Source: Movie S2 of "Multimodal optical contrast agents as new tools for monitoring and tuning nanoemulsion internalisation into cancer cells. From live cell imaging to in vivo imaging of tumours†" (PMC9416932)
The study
The authors make two near-infrared-emitting dyes, D1 and D2, load them into oil-in-water nanoemulsion droplets (about 150 nm), some coated with PEG, and use several kinds of optical imaging to follow the droplets and their dye in live cancer cells and in mice.

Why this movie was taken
It follows live U87 cells (a human glioblastoma model) after PEG-coated droplets carrying dye D2 (NE[D2]-PEG) are added to the medium. Four panels show the same field: bright-field (top left), confocal fluorescence excited at 561 nm (top right), and two-photon fluorescence excited at 820 nm (bottom left) and 1020 nm (bottom right). In the three fluorescence panels white is dye emission, collected at 610-800 nm; the dye is bright in oily or lipid surroundings and almost dark in polar ones. There is no separate organelle or membrane marker. Images are 1.5 min apart; the clock (h:min after addition) runs from 00:07 to 00:46. Scale bar 40 µm.

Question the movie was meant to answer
Where is the dye signal relative to the cells, and does its intensity or distribution change over time?

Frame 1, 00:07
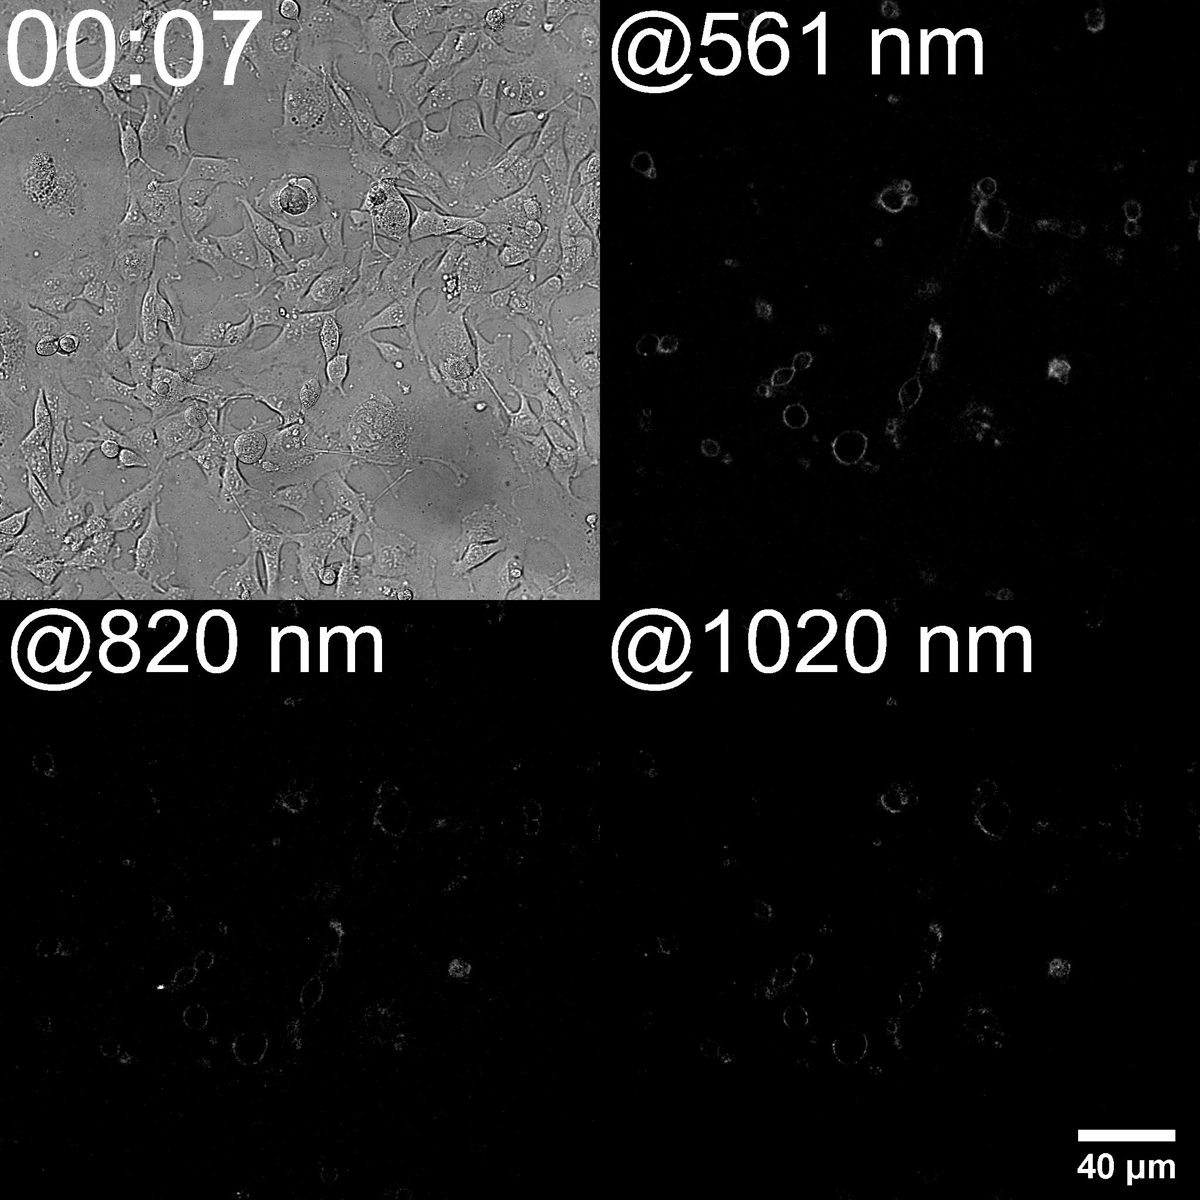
U87 glioblastoma cells form a crowded layer here, mostly flat and spindle-shaped with some rounded cells standing taller. Each cell is bounded by a lipid bilayer and contains further lipid environments, including organelle membranes and lipid droplets. D2 could reach these by leaving the nanoemulsion oil and partitioning into the plasma membrane, or by riding inside whole droplets taken up by endocytosis, a route usually slower and more punctate. PEG normally limits droplet adhesion and uptake, so the experiment asks whether dye stays at the surface or enters, and how fast.

At 7 min, D2 is weak and mainly at the cell edge: thin, fairly continuous rings trace the rounded cells, whose interiors are nearly dark. This suggests early dye in or on the plasma membrane, although droplets stuck to the surface are too small to exclude. Most flat cells show little signal, perhaps because the optical section passes above them, so they cannot yet be called unlabelled. A few filled patches may be cell tops cut tangentially, or cells with internal dye. The medium looks dark, so any suspended droplets are probably too dilute or mobile to register. Both two-photon excitations show the same outlines more faintly, supporting one dye distribution.

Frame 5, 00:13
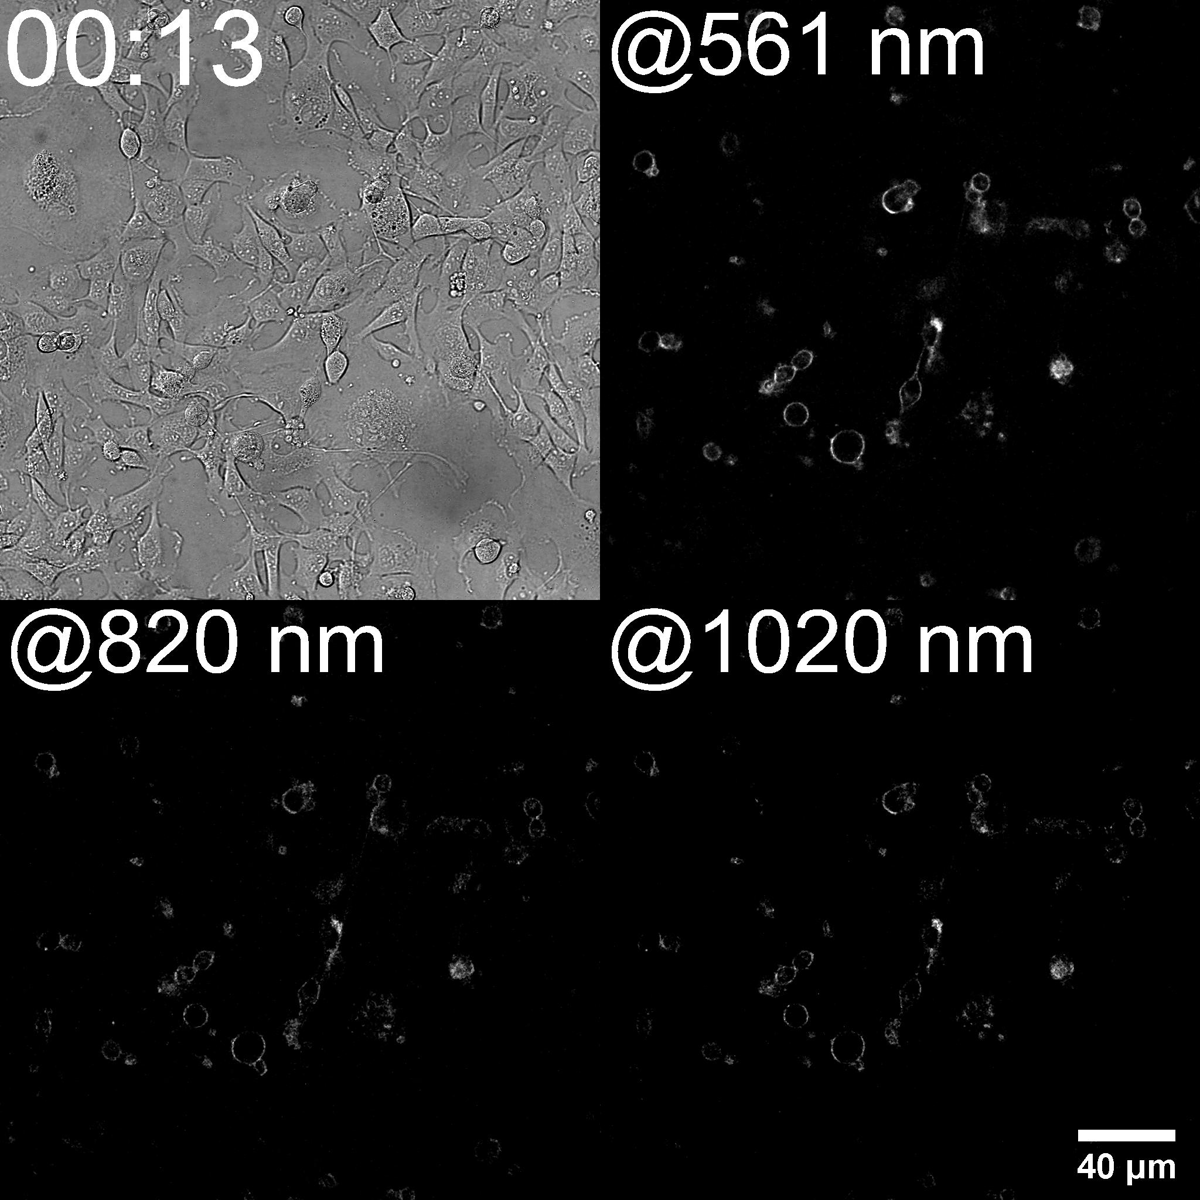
D2 keeps building up at the cell surfaces over these 6 min. The rings around the rounded cells brighten frame by frame, to nearly twice their first level at 561 nm, while most of their interiors stay nearly dark. Because the rise is steady and shared between cells, and the medium remains dark, the dye is probably moving from droplet oil into the plasma membrane, where it becomes emissive; droplets accumulating on the surface could look similar.

The cells are also changing shape. Two spindle-shaped cells, one near the lower edge of the layer and one at its upper left, round up, and faint D2 outlines appear where they had none. This supports the idea that flat cells lie below the optical section rather than being unlabelled. A small granular body already lying beside the largest rounded cell comes into contact with it, so the labelled bump there by 13 min is a neighbour or fragment pressing on the cell, or merging with it, rather than a new bleb. The large vacuolated cell changes from ring to filled patch, but this could be its surface cut tangentially as its height changes, so it is not yet evidence of uptake.

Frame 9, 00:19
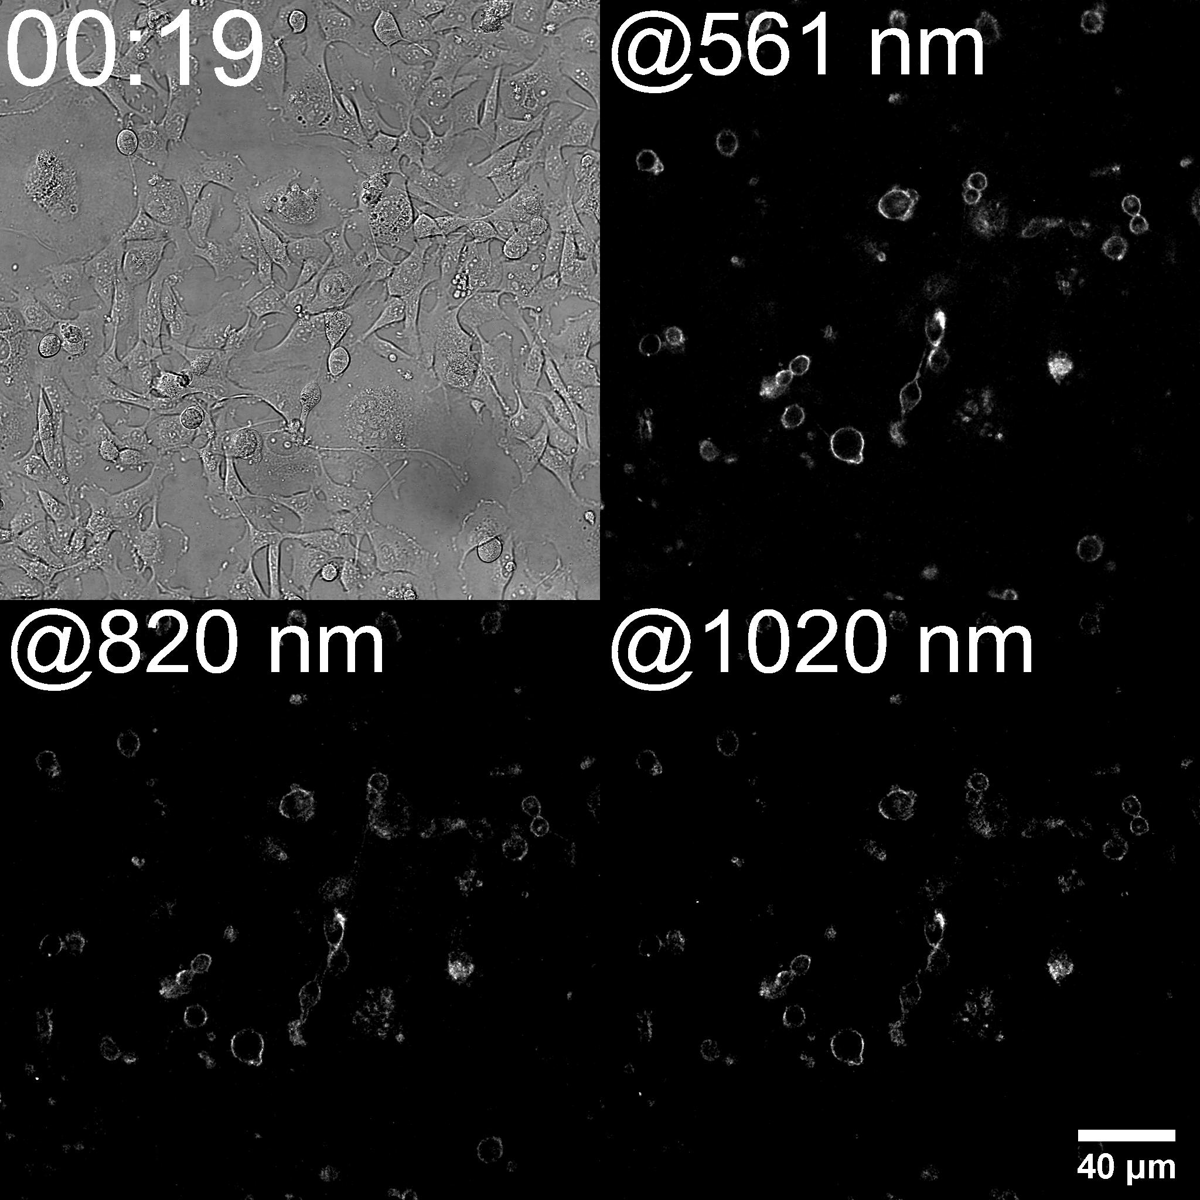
U87 surfaces keep collecting D2, and by 19 min the outlines are more complete as well as brighter. Rounded cells near the upper-left and lower-right edges of the layer go from faint traces to clear rings, and a second ring emerges in the central cell chain. Because most flat neighbours remain dark, some new rings may be cell tops entering the optical section as well as dye gain. The largest rounded cell still has a bright rim around a dark interior, its rim now almost three times as bright as at 7 min, so dye is reaching its surface faster than its internal membranes, as expected for partitioning into the plasma membrane.

The cell behind that second ring is probably in mitosis. It has rounded from a tapered shape, and from 16 min bright-field shows a band across its middle, as chromosomes lined up at metaphase would give. The other rounding cells may be entering mitosis too.

One large granular cell goes from a partial, lobed outline to a closed rim with small protrusions, suggesting active cortical remodelling. That cell and a few smaller ones also show a weak interior haze. This could be early internalised dye, but surface folds or oblique cuts through the membrane remain as likely.

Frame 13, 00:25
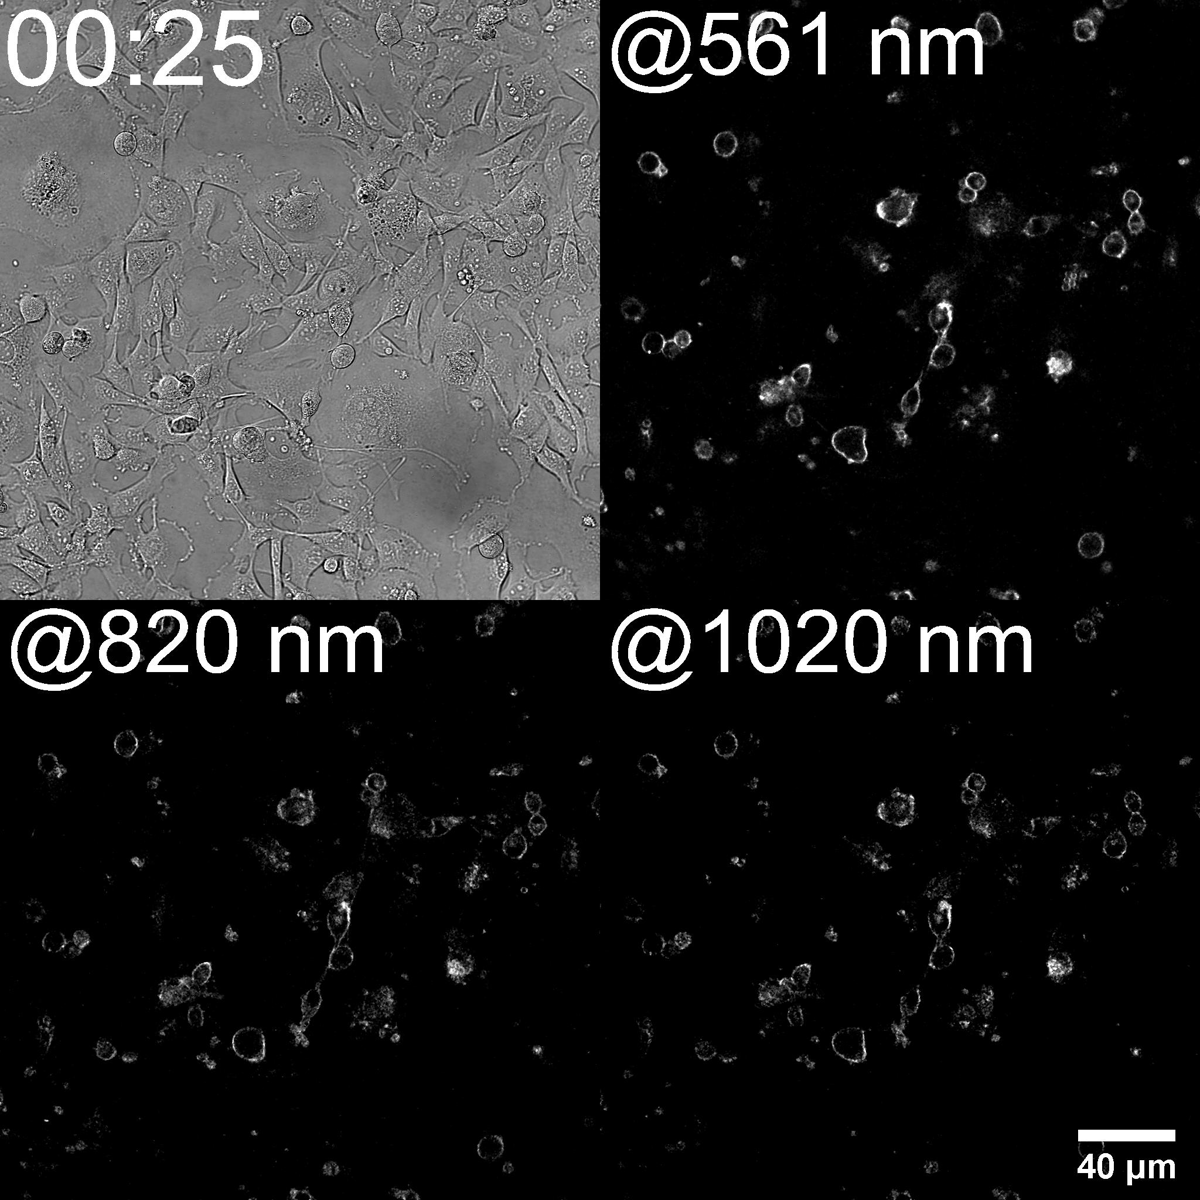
U87 cells are still loading D2 mainly at their surfaces, and the signal over the whole field rises by more than a third in this interval. Cells ringed from the start now gain slowly, about a tenth to a quarter, while recently rounded cells gain more and further cells join, so the field is not near saturation. Most interiors stay dark, so at 25 min surface labelling still outpaces any entry.

The largest rounded cell keeps its circular outline until 23 min, then becomes indented on one side by 25 min. Its rim stays continuous, so its membrane is being reshaped rather than ruptured; a one-sided cleavage furrow, local cortical tension or pressure from a neighbour could do this. The rounded cell of the central chain keeps the band across its middle until about 23 min, which supports a metaphase plate. A smaller ringed cell narrows as its bright-field body becomes oval, so its smaller ring need not mean dye loss. At the left margin, a flat cell rounds up from 23 min and shows only weak D2.

The granular cell gains a bright crescent on one side and more interior haze. Folded or obliquely cut membrane could explain both, though some internalised dye is possible.

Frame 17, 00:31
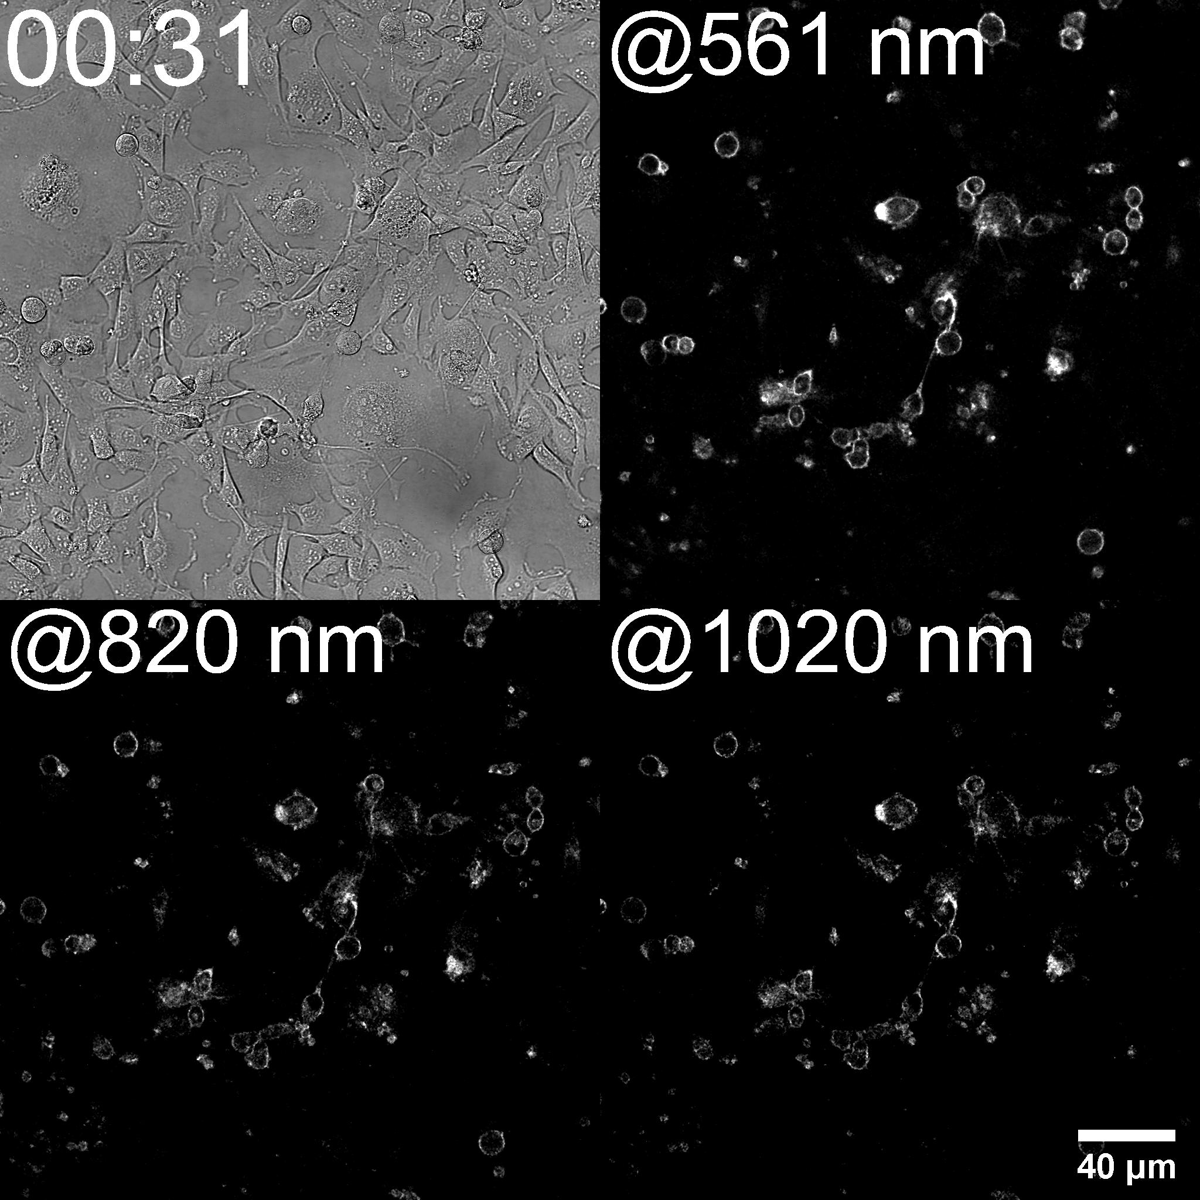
The largest rounded U87 cell splits into membrane-bound lobes, probably by dividing. Its indentation deepens into a furrow by 26 min, and by 28 min one lobe is closed off, while the rest has become a second lobe and a beaded row reaching toward the neighbouring cell chain. A round body that appears inside the outline in bright-field at 26 min sits over the start of this row and moves outward with it. The cell was about 13 µm across, against about 9 µm for other rounded cells, so a three-way split of an oversized, perhaps polyploid, cell is plausible, with the beads as blebs on the third lobe. Tripolar divisions are the commonest multipolar type in at least one cultured line (PMC13325660). Apoptotic fragmentation is less likely but not excluded. D2 outlines each lobe, as expected for dye in plasma membrane shared out between them.

A different cell, in the cluster near the left margin, may be dying: between 28 and 31 min its granular contents gather at one side and a clear balloon, thinly lined with D2, swells from the other.

The granular cell gathers D2 into a bright cap, suggesting folded or ruffled membrane. The newly rounded cell at the left margin gains a clearer ring, and the large vacuolated cell a partial rim and more haze. Small internal spots appear in a few bodies, including the upper cell of the central chain, but most rounded interiors remain dark.

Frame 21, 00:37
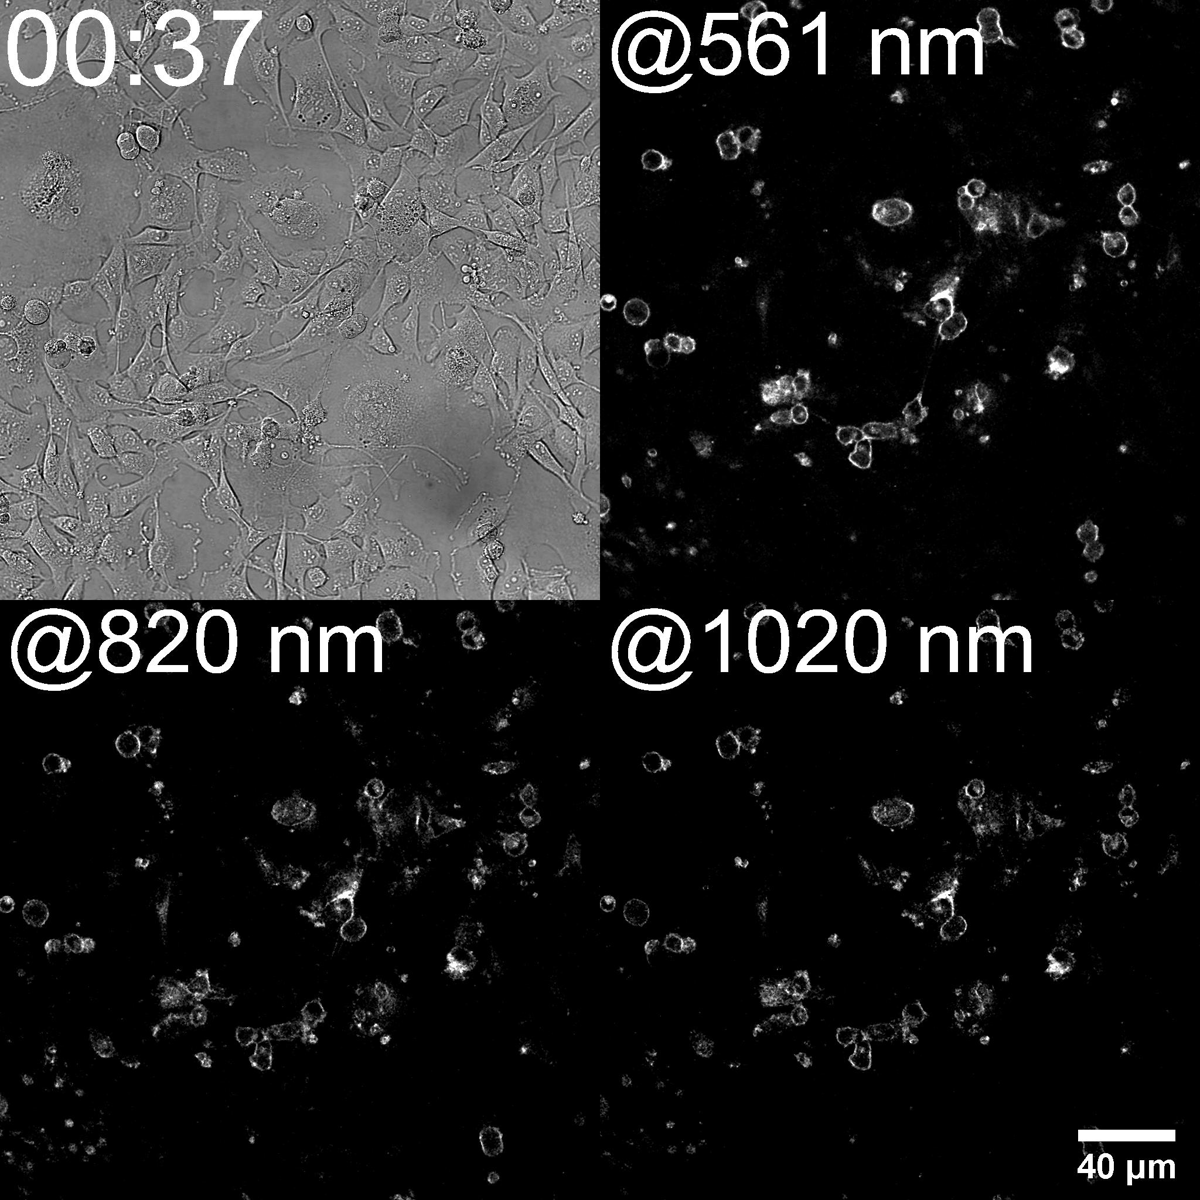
Two rounded U87 cells are dividing. The one near the lower-right edge of the layer, which has been round since about 14 min, lengthens by 35 min and by 37 min is pinched at its middle into two similar lobes, as an actomyosin ring would do in cytokinesis. The 820 nm view still shows it elongated, probably because the excitations were recorded in sequence. A rounded cell at the upper left becomes two-lobed at 37 min, and bright-field shows a bright band inside each lobe, probably the two separated sets of chromosomes. D2 follows the whole outline in both, so plasma membrane that was already labelled probably supplies both daughters. The flat neighbour of the upper-left cell rounds up at about 35 min and gains an outline, and the round cell of the central chain starts to lengthen at 37 min.

The three lobes from the largest rounded cell stay together. The beaded row has become one smooth, elongated body by 35 min, similar in width to the other two, which fits a blebby division better than fragmentation.

The capped cell loses its D2 cap between 35 and 37 min, becoming a smooth oval with interior haze. Folded membrane probably flattened or left the optical section. Most rounded cells still have dim interiors, but faint spots are appearing in the lobes of the largest cell.

